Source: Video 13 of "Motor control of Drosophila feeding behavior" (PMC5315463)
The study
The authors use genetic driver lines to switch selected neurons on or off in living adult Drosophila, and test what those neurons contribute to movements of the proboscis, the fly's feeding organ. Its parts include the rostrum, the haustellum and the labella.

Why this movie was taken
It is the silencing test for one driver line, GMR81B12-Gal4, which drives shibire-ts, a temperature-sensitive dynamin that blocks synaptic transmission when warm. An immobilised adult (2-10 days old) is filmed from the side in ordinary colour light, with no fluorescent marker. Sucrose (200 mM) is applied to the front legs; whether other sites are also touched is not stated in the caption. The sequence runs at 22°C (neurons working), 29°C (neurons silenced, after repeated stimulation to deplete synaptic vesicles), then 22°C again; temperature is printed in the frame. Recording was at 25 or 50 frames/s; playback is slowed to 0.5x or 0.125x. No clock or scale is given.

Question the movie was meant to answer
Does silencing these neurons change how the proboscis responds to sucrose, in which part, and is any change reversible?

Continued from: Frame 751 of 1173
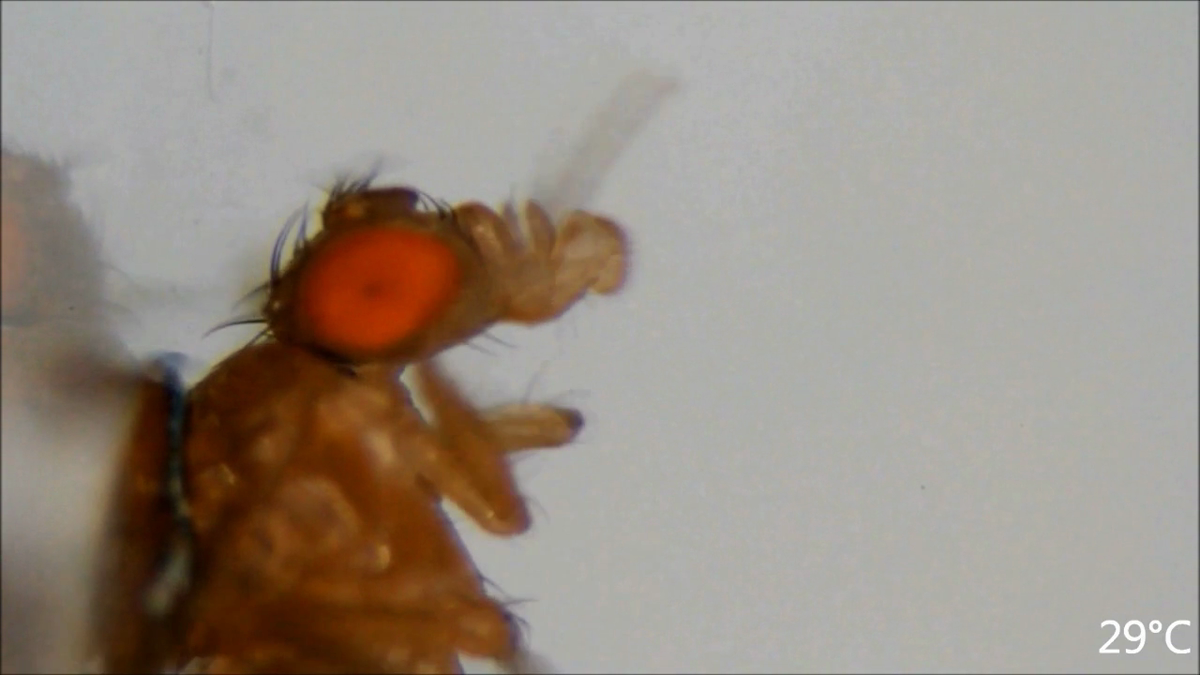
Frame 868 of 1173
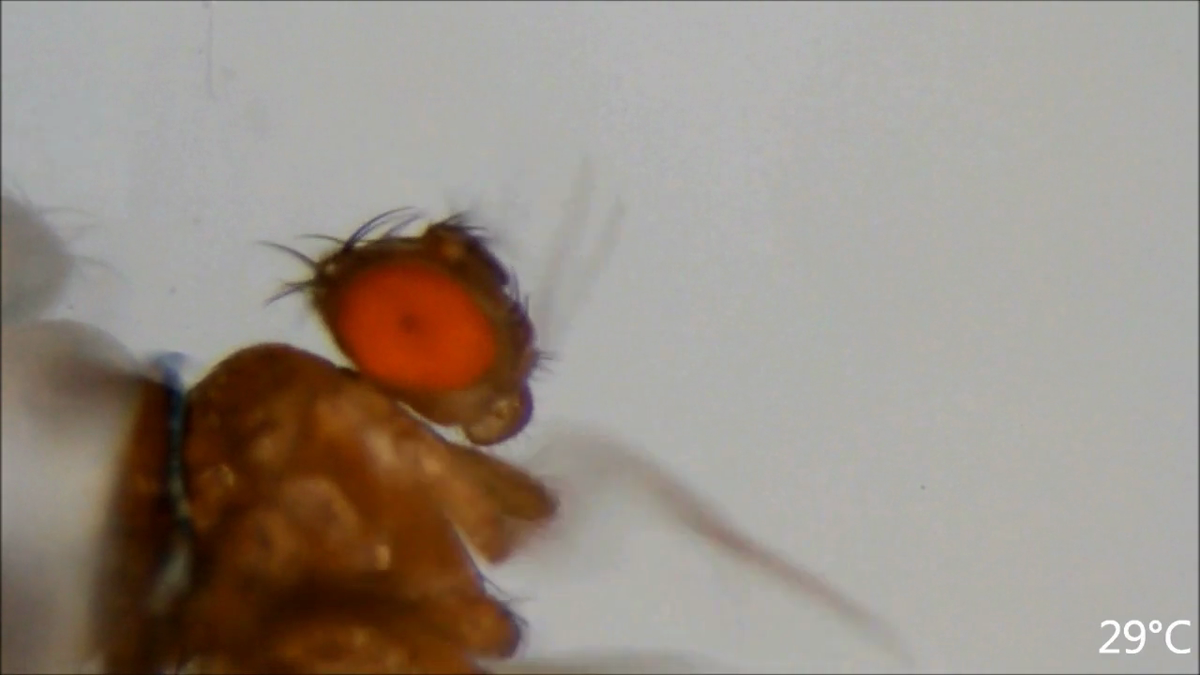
The fly makes one more reach at 29°C, and this gives the best test of the labella. The haustellum swings out while the head moves fast enough to blur, then lies fully in line with a forward rostrum, almost level. At 22°C the labella lay past the haustellum's end in a comparable pose; here they are folded back beneath it. Three haustellar openings at this temperature have now shown no clear labellar extension, which fits loss of labellar extensor output with the rostrum and haustellum spared. A leg crosses the eye during the swing, but it does not cover the labella in the sharp view.

The haustellum then refolds into the short, upturned pose while the rostrum is still partly forward. The rostrum draws in steadily, the maxillary palps settle against the face, and only the rounded labella remain exposed. Retractor muscles evidently still work.

A foreleg lies beneath the labella during part of this fold and could help push, but the proboscis stays tucked once it moves away. The head finally pitches down, probably through neck muscles, while the legs keep sweeping. Without an applicator in view, the fold probably reflects fading taste drive rather than a failed new response.

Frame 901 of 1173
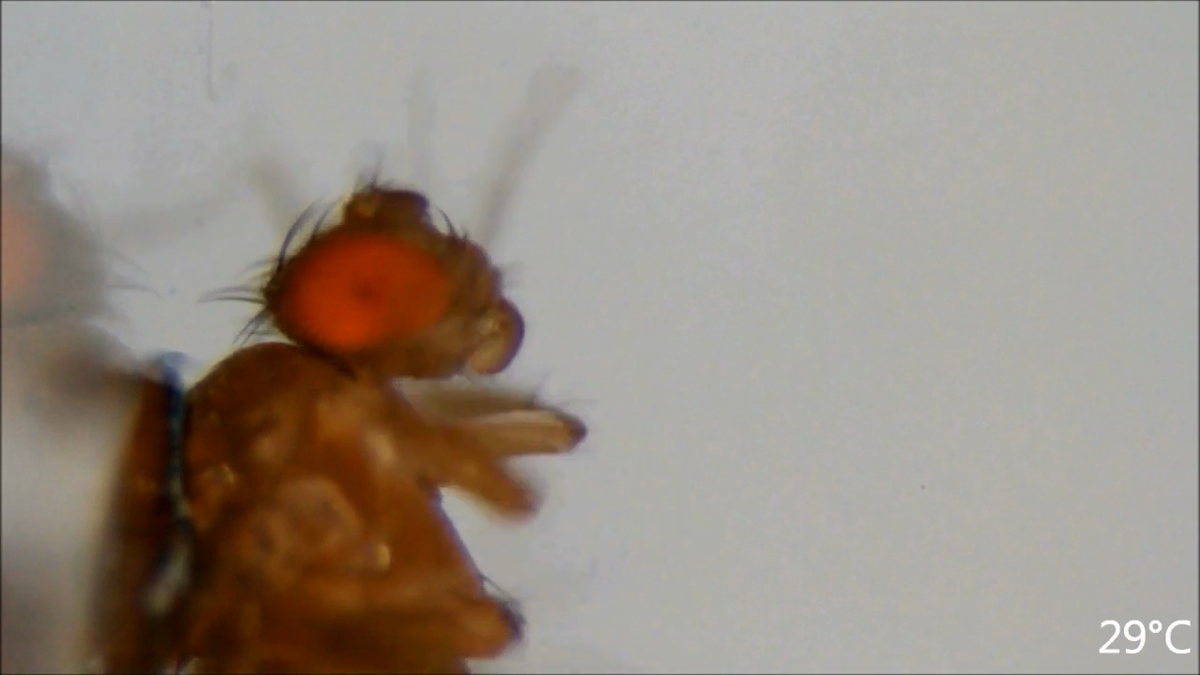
The fly keeps its proboscis fully tucked at 29°C while its legs and neck stay active, so the feeding program has probably fallen below the level needed to lift the rostrum. For the first half the head holds still and the forelegs sweep ahead of the thorax and raise beside the face. The head then pitches up and draws back over the thorax, and the forelegs' basal segments swing upward. The rounded labella simply travel with the face.

Neck muscles probably drive the tilt, but a blurred leg crosses the front of the eye as it happens, so contact could contribute, as in struggling or head grooming.

No applicator is visible, so this is not a failed response to sucrose. It does show that head pitching and leg movement do not by themselves pull the proboscis out, making it less likely that the earlier 29°C rostrum extension was merely a by-product of struggling. Vigorous leg movement also argues against general motor failure from warming.

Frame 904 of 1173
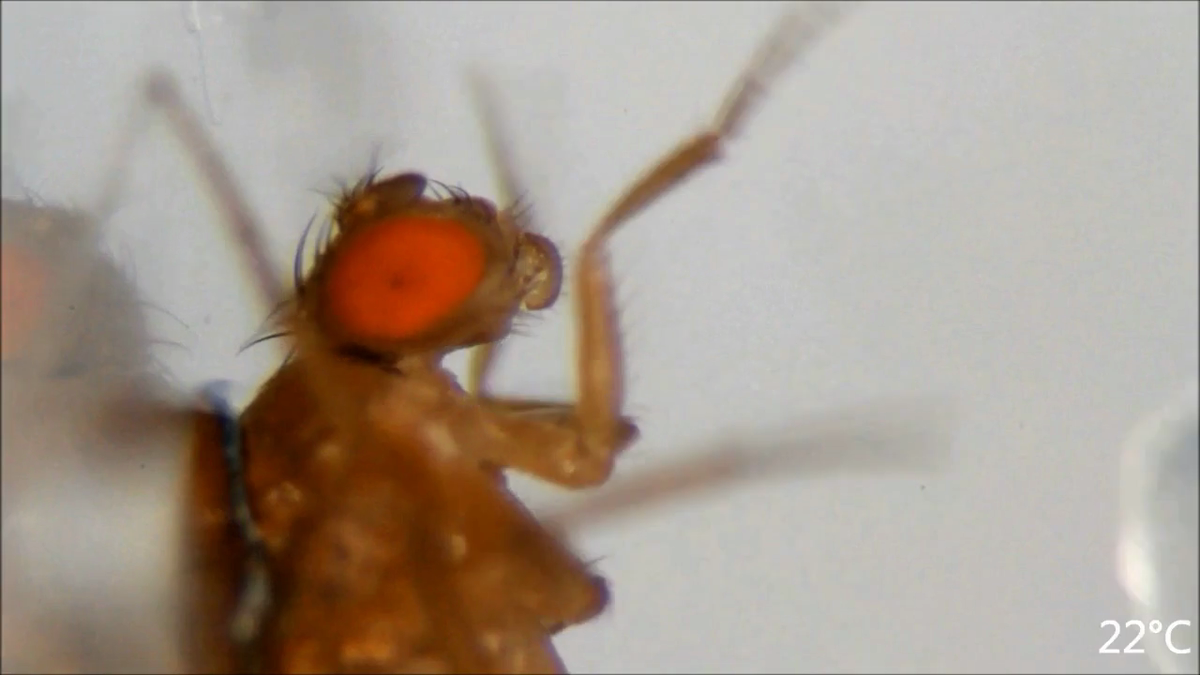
The movie cuts back to 22°C, where the GMR81B12 neurons should regain transmission. From other work, shibire-ts dynamin recovers on cooling and the terminals rebuild their vesicle pools, typically within minutes; the cut hides how long this fly was given. The changed head and body posture belongs to the cut, not to recovery itself.

The fly starts this stage with its proboscis retracted, the rounded labella tucked against the face as at the end of the 29°C stage. Restored transmission therefore does not by itself drive extension, and the circuit still appears to need a taste signal. The legs are active: the near foreleg is raised ahead of the face, its distal part moving, and another leg blurs below it.

A translucent object ahead of the fly is probably the applicator, not yet touching a leg. If silencing kept the labella folded on an open haustellum, sucrose should now be able to bring them forward again; labella that stay folded would instead point to fatigue, weak taste drive or incomplete recovery.

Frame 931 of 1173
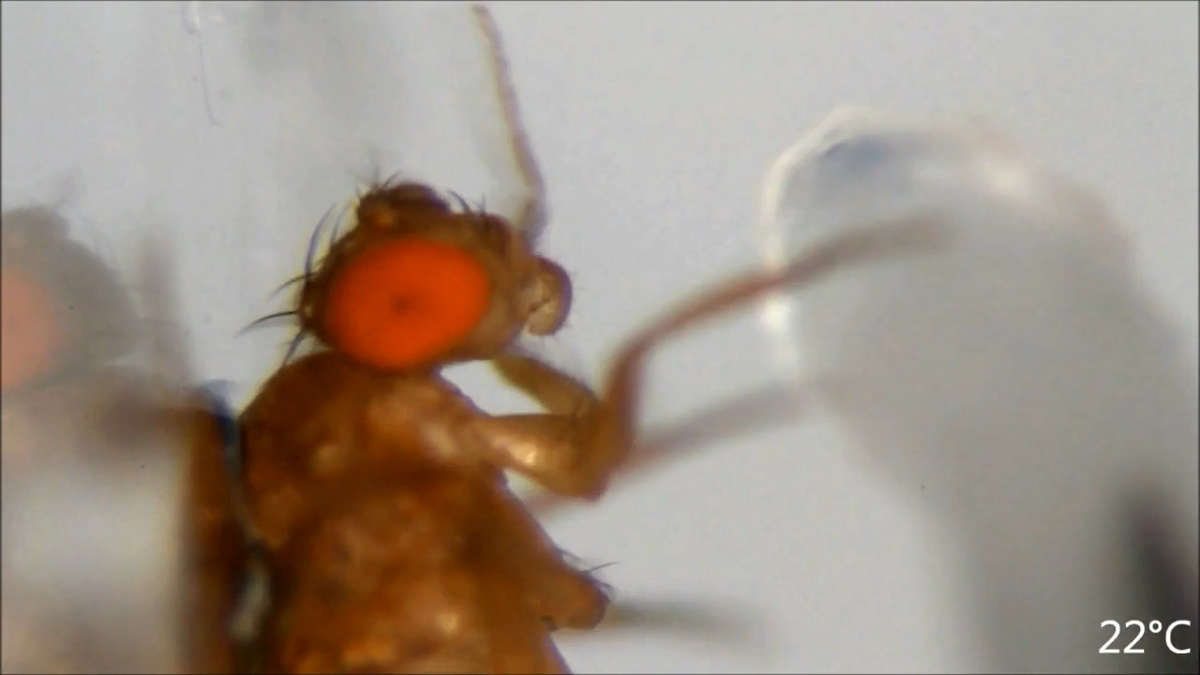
The fly's legs now meet what is presumably the sucrose, but its proboscis has not yet answered. The near foreleg beats up and down in front of the face while the applicator moves in. It then swings down and forward until its tarsus overlaps the applicator's tip, and it still lies there at the end. A lower leg also overlaps the applicator's edge, briefly at first and again at the end. Overlap in a side view does not prove that taste bristles touched liquid, but the foreleg's pose resembles the one before the first 22°C reach.

The labella stay tucked against the face, moving only slightly with the head. The foreleg overlap lasts just the last few frames, so sugar input may still be travelling through nerve cord and brain to the rostrum motor neurons. This is not yet a failed response. The other foreleg lifts in front of the face without drawing the proboscis out, again separating leg movement from extension. Recovery of labellar extension remains untested.

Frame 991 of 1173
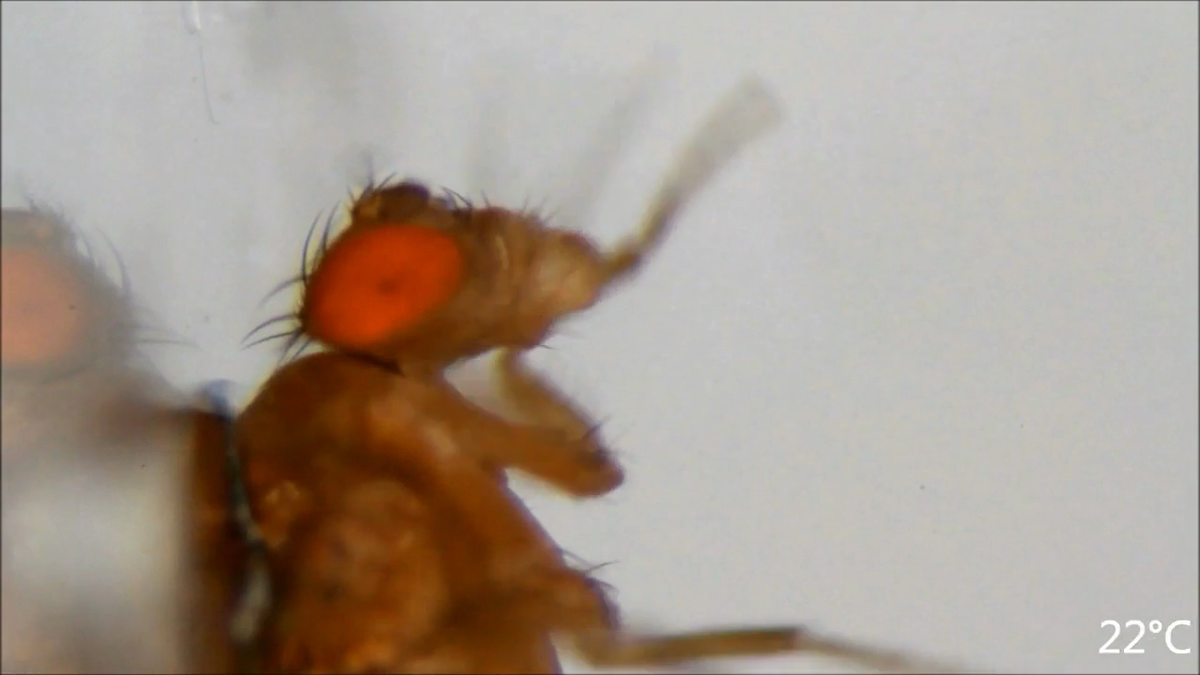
The restored 22°C circuit now answers sugar contact, at first by moving the rostrum. While a foreleg tarsus still overlaps the applicator, the rostrum pushes forward, carrying the labella away from the face. This fills the delay left open in my last note, so taste input probably still reaches the rostrum motor neurons.

The haustellum does not visibly join in during contact. More legs reach the applicator, then it withdraws and the legs spring free, yet the labella stay a compact cap at the rostrum's end. The first 22°C reach also unfolded only after the applicator had left, so a late haustellum is not evidence of incomplete recovery, although the contact is longer this time and fatigue or weaker drive could add to the delay.

By the end the head pitches up and the rostrum projects at least as far. The slender, blurred structure rising beyond its tip is a foreleg, not an unfolding haustellum. With the haustellum closed, the labella cannot yet be judged, so reversibility is still unsettled.

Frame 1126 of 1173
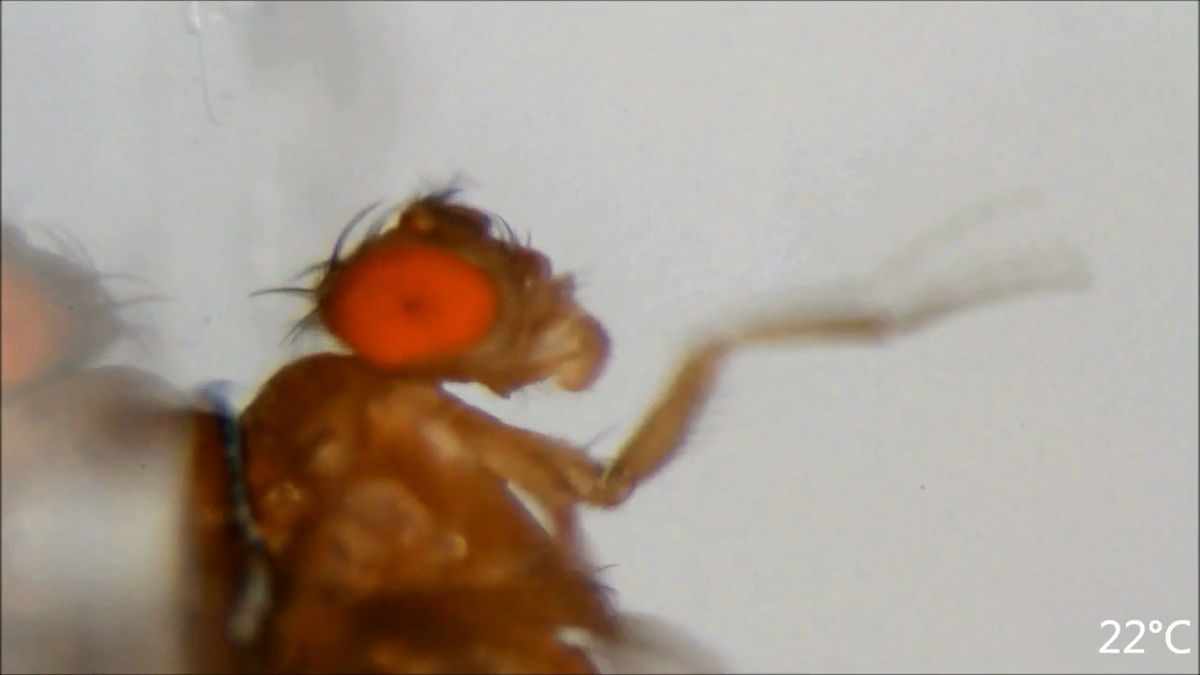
The recovered fly makes a full proboscis reach at 22°C, and its labella come forward again, supporting a reversible effect of silencing on labellar extension. The rostrum swings forward with the maxillary palps lifted off the face, and the haustellum opens nearly in line with it. At first the labella are still folded back under the haustellum's end, much as at 29°C. As the head pitches down and the proboscis comes level, they swing forward past it. In the comparable level pose at 29°C they stayed folded, so restored transmission from GMR81B12 neurons is a likely reason, though this is one reach.

The haustellum's opening is less telling. Playback is slowed here too: the fly holds it for about eight camera images, against three to five in each 29°C opening and well over thirty in the first baseline. Fatigue or waning taste drive could account for such differences.

The haustellum then shortens, the head pitches up, and it opens once more, obliquely upward. Finally both joints fold, and the labella return almost to the face. Opening of the labellar lobes remains unclear.

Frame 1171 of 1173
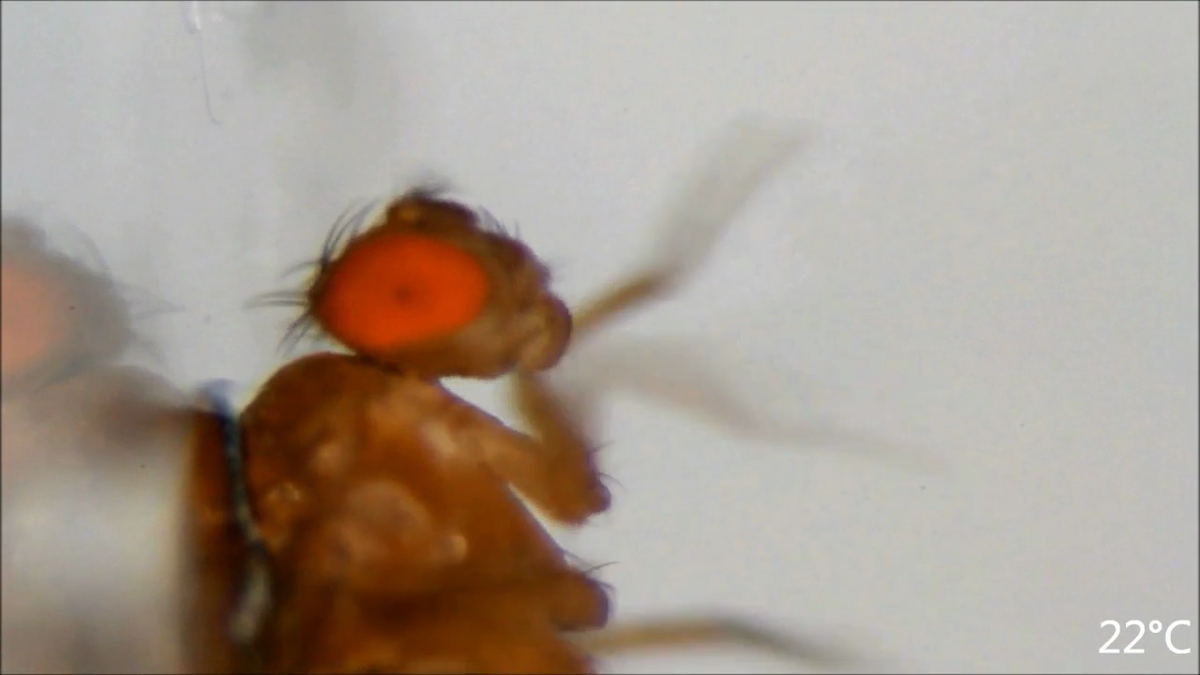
The fly finishes the fold and stays at rest, so the feeding program has probably run down while circuits for the legs and neck remain active. The labella settle the last short distance against the face early on, then move only with the head, which pitches up slightly at the end. The forelegs keep reaching and folding, twice crossing or closely overlapping the labella without drawing the proboscis out. That weakens, without excluding, the idea that sugar left on the tarsi renews the taste drive. No applicator is visible, so this is not a failed response.

Across the movie, sucrose moves the rostrum and opens the haustellum at both temperatures, but the labella clearly extend only at 22°C. This fits the labellar extensor motor neurons that GMR81B12 labels in other work (PMC7316511), with a reversible loss of their output on silencing. The labella also folded at times at 22°C, so the contrast is suggestive. One fly without a heated control cannot rule out temperature or fatigue, and sideways opening of the labella remains unresolved.

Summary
Sugar-sensing neurons in the legs feed circuits in the nerve cord and brain, whose motor neurons drive separate muscles for the rostrum, haustellum and labella. At 22°C, after a foreleg met the applicator (by frame 169), the fly raised the rostrum, unfolded the haustellum and held the labella forward (clear around frames 185–217 and 271–349). It re-aimed the reach, tucked the labella from about frame 371, then retracted by frame 478.

At 29°C (from about frame 481), shibire-ts should block transmission from GMR81B12 neurons. Leg contact still raised the rostrum and fully opened the haustellum (about frame 585), with two further openings (about frames 693–731 and 757–783). In all three the labella were seen folded back. The proboscis was tucked again by frame 868.

Back at 22°C (from about frame 904), contact first moved the rostrum. A full reach followed (about frames 999–1061); its labella began folded and came forward around frames 1041–1053. The haustellum re-opened briefly near frame 1093, then retracted. Playback is slowed more strongly during most of the reaching, so frame counts overstate some durations.

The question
The movie answers partly. Silencing appears to impair labellar extension while sparing rostrum lifting and haustellar opening. The best contrast is between near-level, open poses: labella past the haustellum's end at frames 329–349 and 1047, folded back beneath it at frame 779. In other work GMR81B12 labels the motor neuron of muscle 6, whose silencing impairs labellar extension (PMC7316511), and in the companion activation movies the labella swing out from a still retracted proboscis. The forward labella at frame 1047 support reversibility.

The evidence is modest. At 22°C the labella were also folded for part of both reaches (frames 313, 371–413 and 1007–1025), and two of the three 29°C openings were raised or beside legs. The shorter haustellar openings at 29°C could be a weak secondary effect or fading drive; the recovery opening was only somewhat longer. One fly and no heated control without shibire-ts cannot exclude temperature, fatigue or mechanical effects. Sideways opening of the labella was never clear enough to judge.

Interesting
1. At 29°C the haustellum opened fully while the labella stayed folded (frame 585, during leg contact). Loss of labellar extensor output, weaker taste drive, or a leg beside the labella could explain this. The posture is clear; its cause is inferred. Touching sucrose to a restrained leg well away from the mouthparts, in heated flies with and without shibire-ts, would separate these.

2. At 22°C the labella extended in lower poses and tucked in raised ones. Labellar drive could depend on head and proboscis posture, or simply fade with time, since they were also tucked in a low pose at frame 387. The change in angle is well supported; the rule is a guess. Fixing the head and scoring labellar angle over repeated reaches would test it.

3. The first 22°C reach long outlasted visible contact, while head pitching re-aimed the labella (frames 226–406). This could be a persistent feeding state with food search, or leftover sugar plus struggling. Persistence is well supported; search is a guess. Rinsing the tarsi after contact, and comparing water with sucrose, would test it.

